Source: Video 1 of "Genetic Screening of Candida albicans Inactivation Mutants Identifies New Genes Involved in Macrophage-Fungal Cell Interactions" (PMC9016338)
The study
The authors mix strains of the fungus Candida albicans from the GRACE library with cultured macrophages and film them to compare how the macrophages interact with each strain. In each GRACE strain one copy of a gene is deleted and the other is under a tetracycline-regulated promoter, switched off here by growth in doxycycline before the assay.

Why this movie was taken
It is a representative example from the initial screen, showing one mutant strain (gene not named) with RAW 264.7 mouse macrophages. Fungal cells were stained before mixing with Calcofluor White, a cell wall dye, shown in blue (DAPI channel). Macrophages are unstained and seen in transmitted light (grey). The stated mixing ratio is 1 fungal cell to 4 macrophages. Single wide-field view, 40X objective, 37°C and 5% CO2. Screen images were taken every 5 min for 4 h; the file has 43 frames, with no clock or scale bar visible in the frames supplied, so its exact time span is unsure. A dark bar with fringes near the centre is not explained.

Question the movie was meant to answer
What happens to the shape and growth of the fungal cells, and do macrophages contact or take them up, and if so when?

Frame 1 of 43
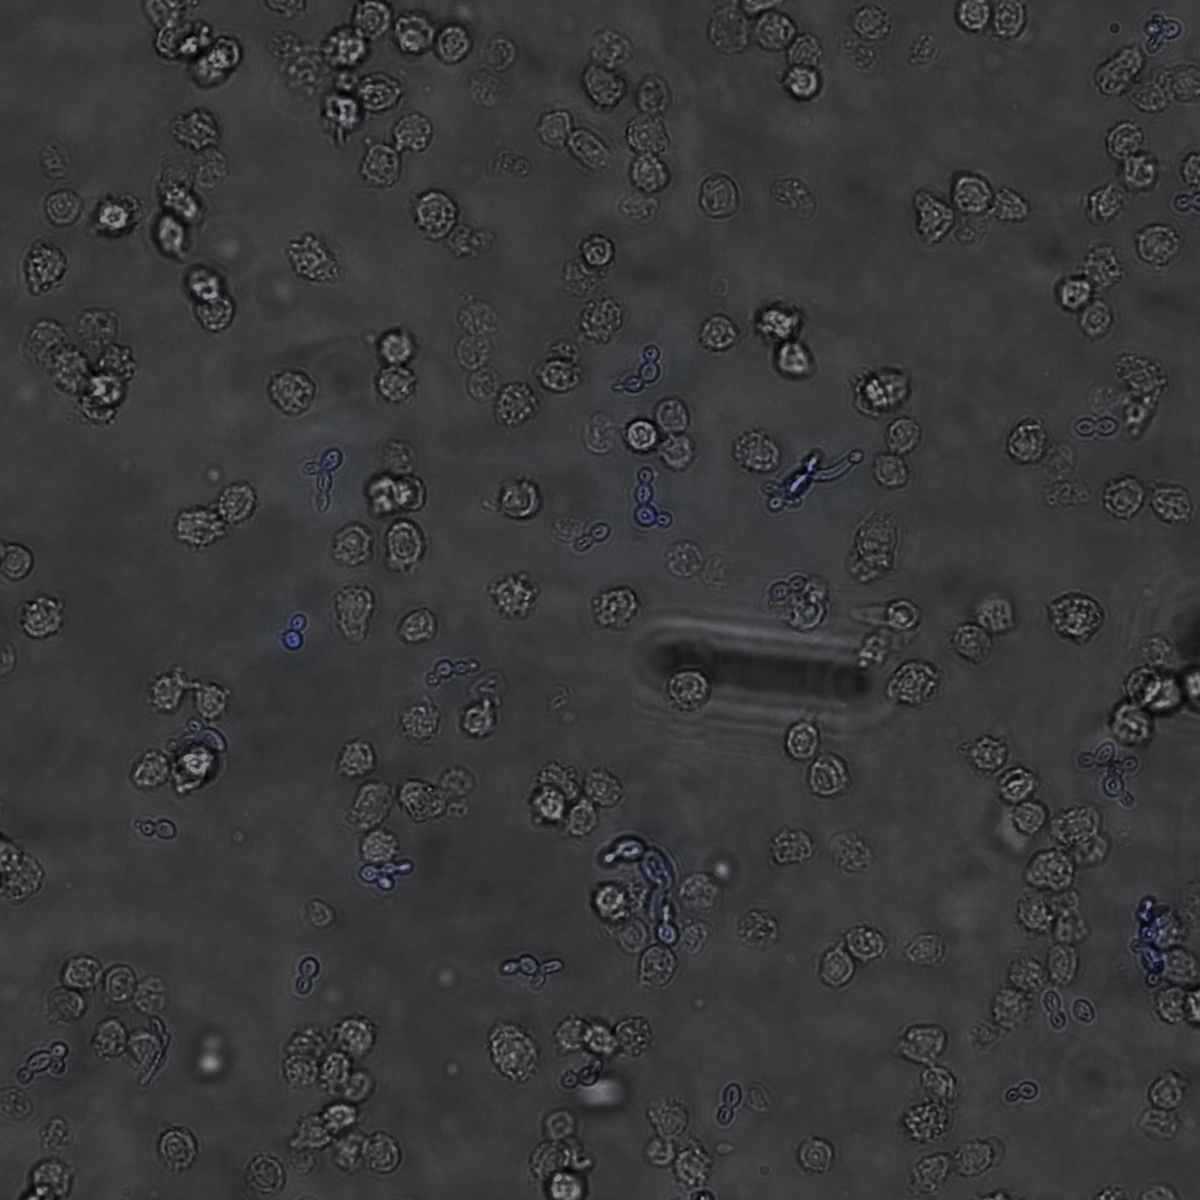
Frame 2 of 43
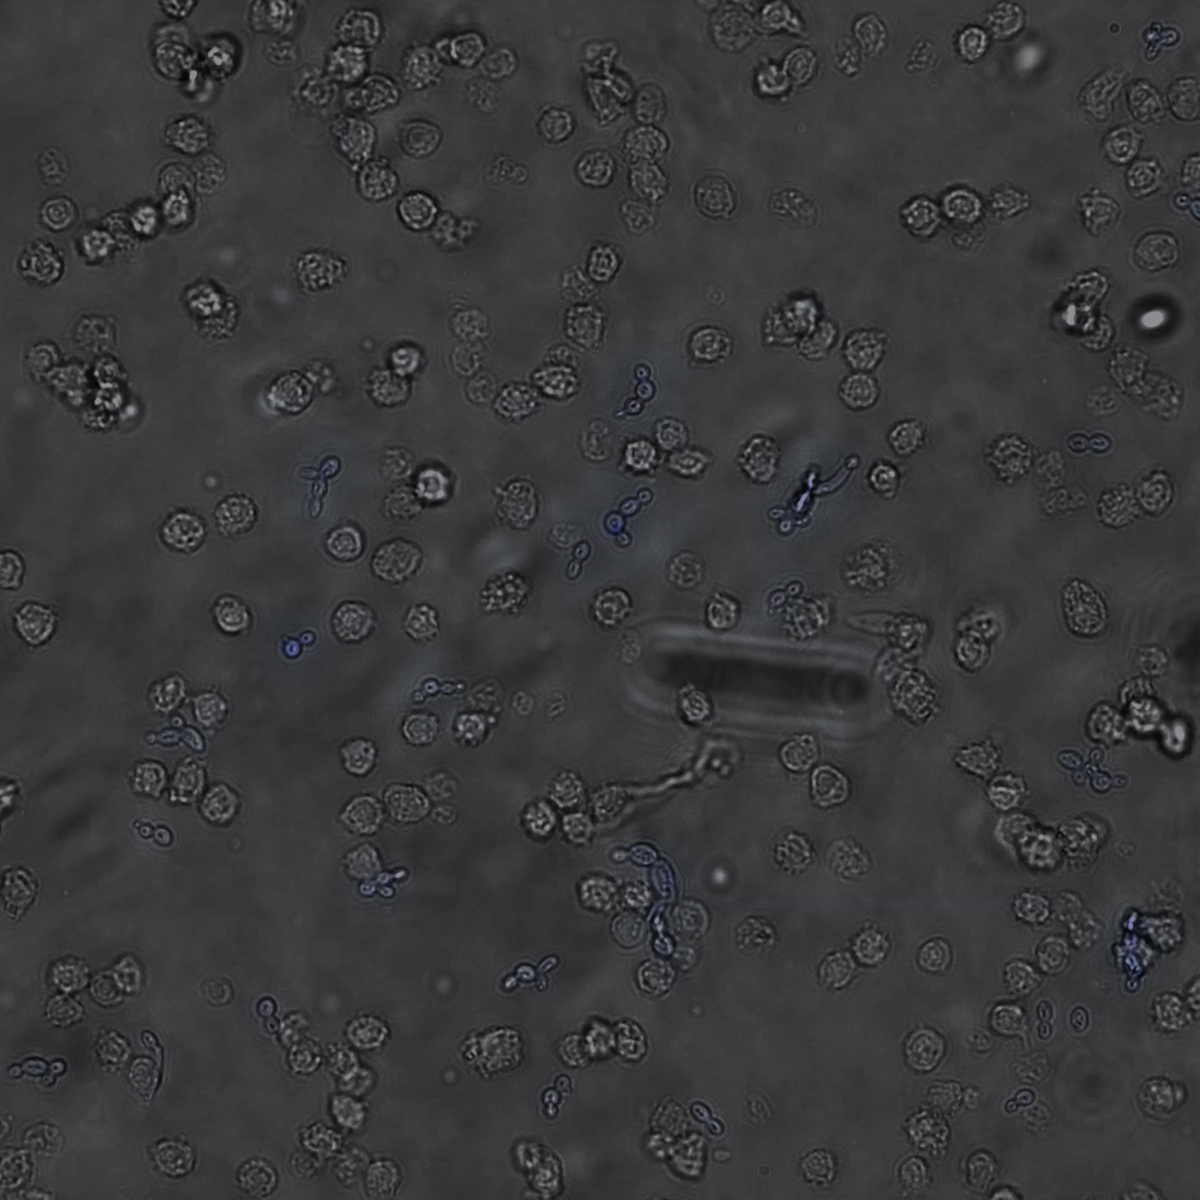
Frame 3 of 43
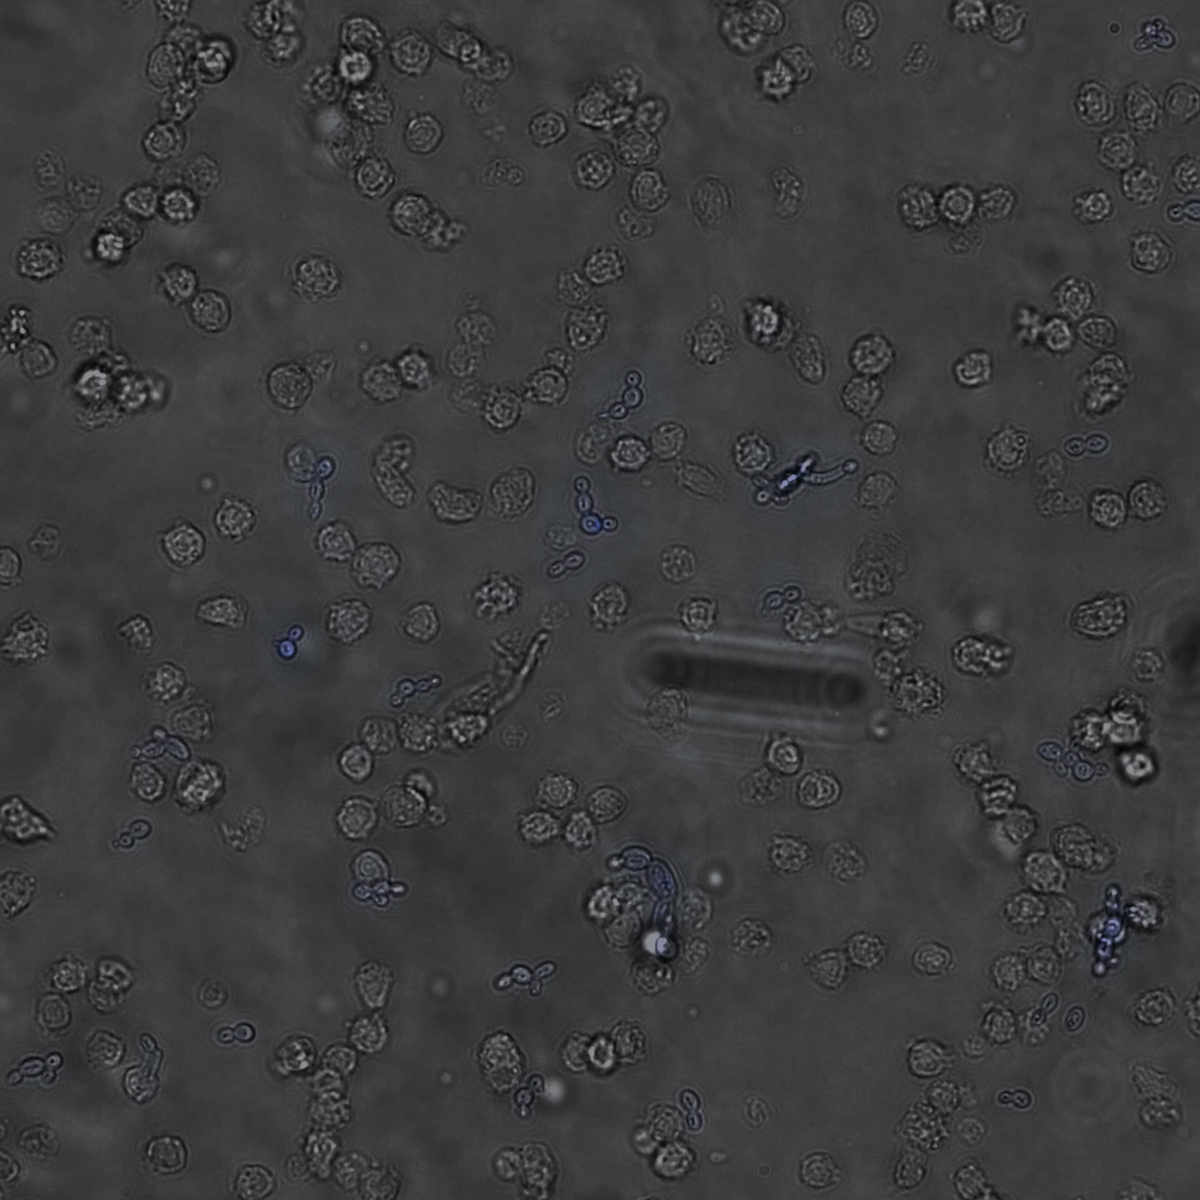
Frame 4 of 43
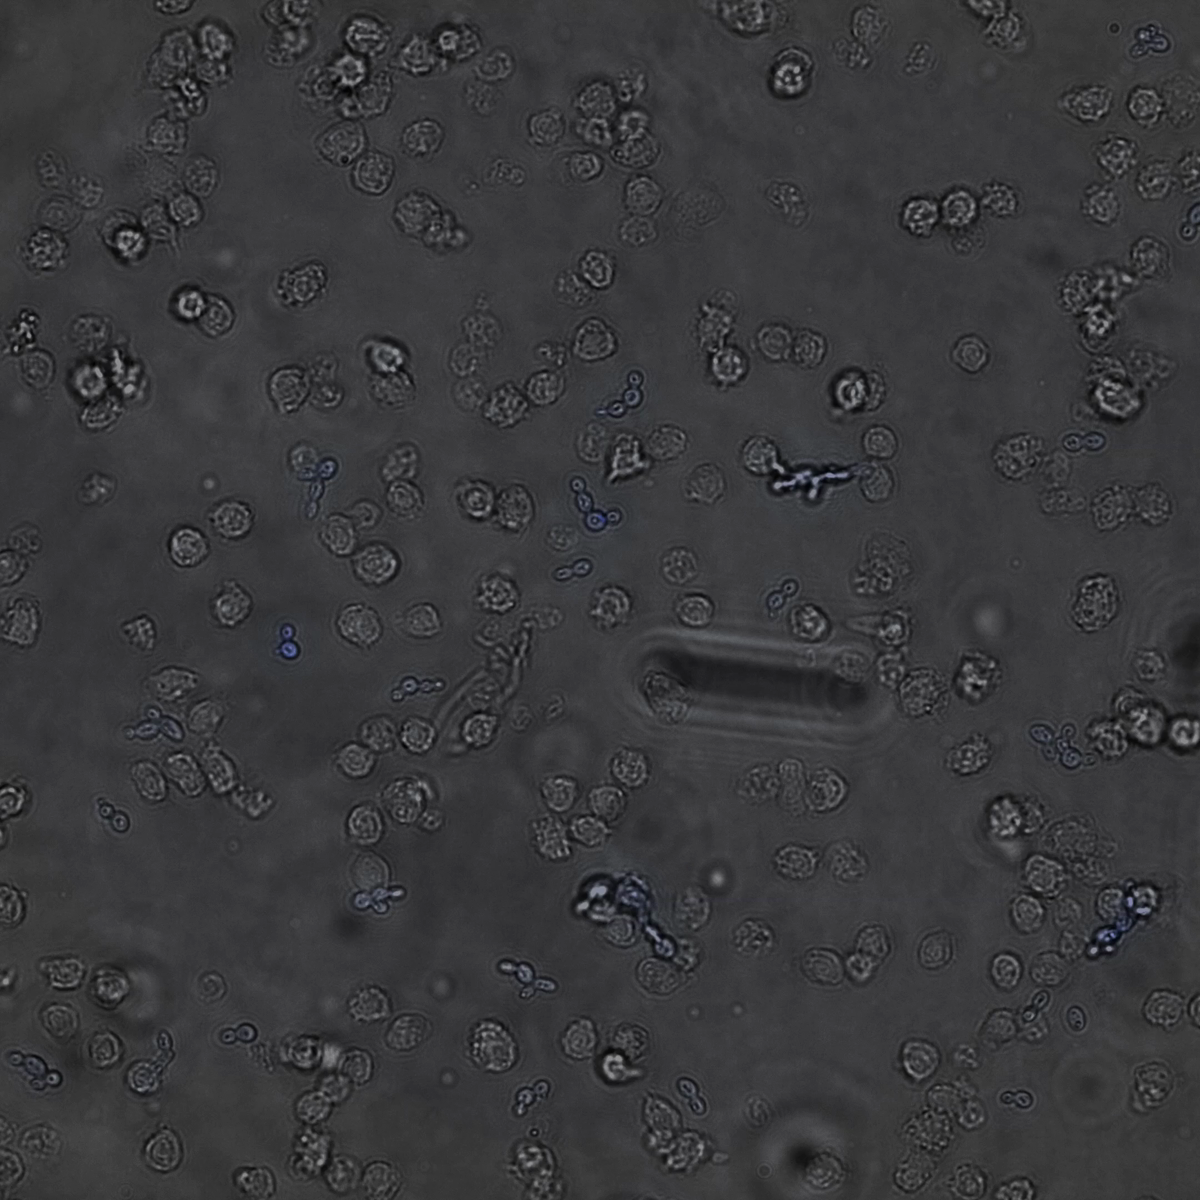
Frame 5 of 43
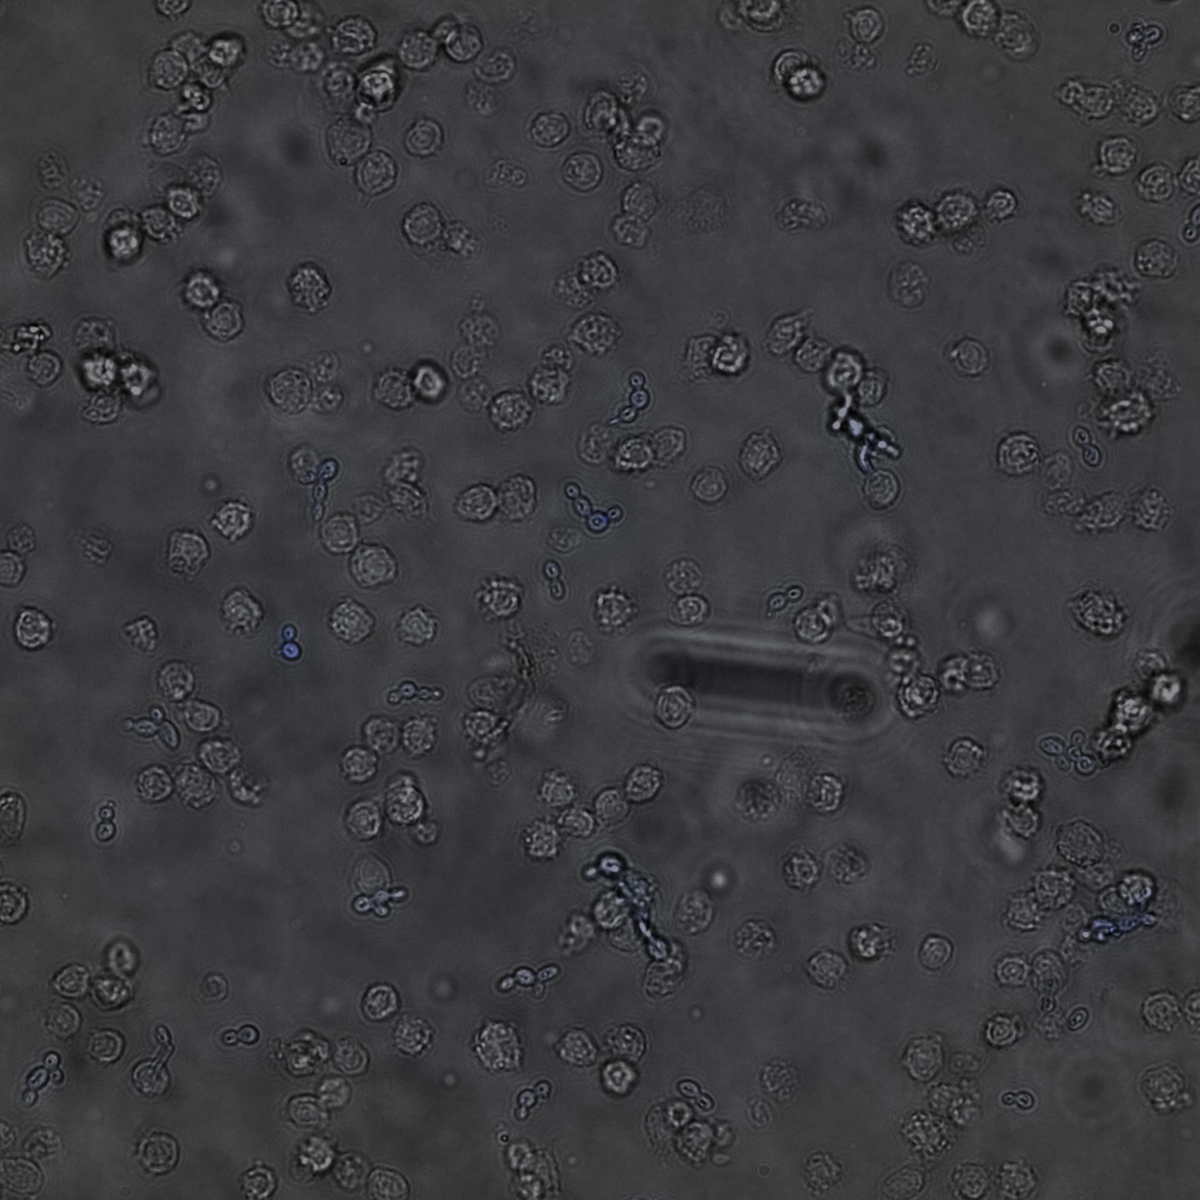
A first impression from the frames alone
Depleted Candida stays joined but makes no visible new cells or germ tubes for the whole movie. Seen: the tracked free groups turn and drift, but keep the same cell number, outline and approximate length from first to last frame. Established: 37°C, CO2 and serum normally induce hyphae within an hour or two, and the notes say the study's wild-type movie does so. Inference: this looks like arrest of both budding and filamentation, not a yeast-locked form that still divides. An essential growth gene fits better than a dedicated hyphal regulator. Joined branched cells at the start suggest the arrest or a separation defect began during doxycycline pre-growth.

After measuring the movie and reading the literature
Yeast mutant that neither divides nor sprouts filaments
In this film, 9 of 9 small free clusters of a gene-depleted Candida strain that could be followed to the end added no visible cell or filament, as the paper already says of this group of mutants, but the film cannot show why.

What the film cannot test comes first. The gene is unnamed, and there is no minus-doxycycline film, viability dye, regrowth test or no-macrophage film of this strain. Why the cells do not grow is therefore inference.

That the followed cells do not visibly grow is real. Frame 1 holds 25 dye-positive objects. Nine free groups could be followed to frame 43, the reader's three among them, and 9 of 9 gain no cell and no germ tube. Seven were measured in transmitted light, where unstained new wall would show: the two-cell group goes from 38.1 to 39.4 px, the branched group from 64.5 to 65.2 px, the chain from 56.3 to 59.1 px by frame 37. The other 16 objects were not followed, so the claim stops at nine.

Some results ran against this. The object count rises to 28, though objects cross the edges and merge or split in the mask. Four lengths rise by 1-3 px, and outlines touching neighbours gave much larger false values. Two filament-like objects appear late; both enter from the image edge already stained and do not visibly lengthen in view, but their earlier history is unseen. Two extra cells on the central chain are a pair drifting into contact, and fine tips on two groups exist from frame 1.

The measurement can see growth: in Video 2, a dye-stained like-wild-type mutant, 3 of 3 chosen filaments lengthen, one from 40 to 83 px. Wild type and a filamentous mutant grow too. General dye toxicity or poor medium is unlikely; a fault in this well or strain-specific dye sensitivity remains possible.

Arrest of both budding and filamentation describes the nine groups well. An essential gene is plausible but untested, and dead cells would look the same. Joined and partly tubular cells at frame 1 predate filming and cannot separate a separation defect from arrest with buds attached.

The paper already reports the finding: yeast-locked mutants are typically non-proliferating throughout, many are essential genes, and Video 1 represents them. Its opened figures plot uptake for the class, or concern other strains. Growth failure in repressed GRACE strains is known elsewhere, as is large-budded arrest after MPS1 repression. What is left is a count and some lengths. The observation is sound, the explanation is the authors' own, and interest is low.

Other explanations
1. Cells dead or dying at loading for reasons other than the depletion, such as handling (about 15%). For: complete absence of growth, no viability dye. Against: nothing direct.
2. Fault in this well, or unusual dye sensitivity of this strain (about 7%). Against: stained Video 2 and unstained wild type grow, but these are other wells and strains.
3. Dividing yeast-locked form lacking only a hyphal regulator (about 4%). Against: 0 of 9 groups bud. A very slow division would be missed.
4. Growth missed by focus or staining (about 4%). Against: the transmitted-light measurement finds growth in Video 2. Remaining: small length rises and 16 unfollowed objects.
Separate question, cannot tell: joined, branched and partly tubular cells at frame 1 may reflect a separation defect or arrest with buds attached.

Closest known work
Nearest: PMC9016338 (source; opened, read in part): same film, same statement of no proliferation and the same essential-gene explanation. Left over: only lengths and counts for nine groups, and that cells are already joined at frame 1.
PMC6591175 (opened at selected passages): same library; 22 repressed strains defective for normal growth; ILS1 repression blocks yeast growth yet allows abnormal filaments in biofilm. Differs in assay, and shows growth-gene loss need not stop filaments.
PMC4098995 (opened at selected passages): conditional repression of MPS1 arrests cells with large buds. Differs in promoter and gene, and has a measured nuclear defect.
PMC8586148, PMC12533916, PMC5028767 (abstracts only): essentiality and fitness in the expanded GRACE library; CDC7 repression yields hyphae.

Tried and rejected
Blue-dye area or object count as a growth measure: rejected, because blue background varies and objects merge, split and cross the edges; the count rose from 25 to 28. Automatic tracking lost or merged groups beside macrophages; positions were then taken from close-ups and merged values set aside, but listed. Candidate new growth was checked at five places: central chain, bar pair, upper chain, lower-left filament, top filament; none was new growth seen within the field. A search for Calcofluor inhibiting growth gave no direct match in the titles and abstracts returned.

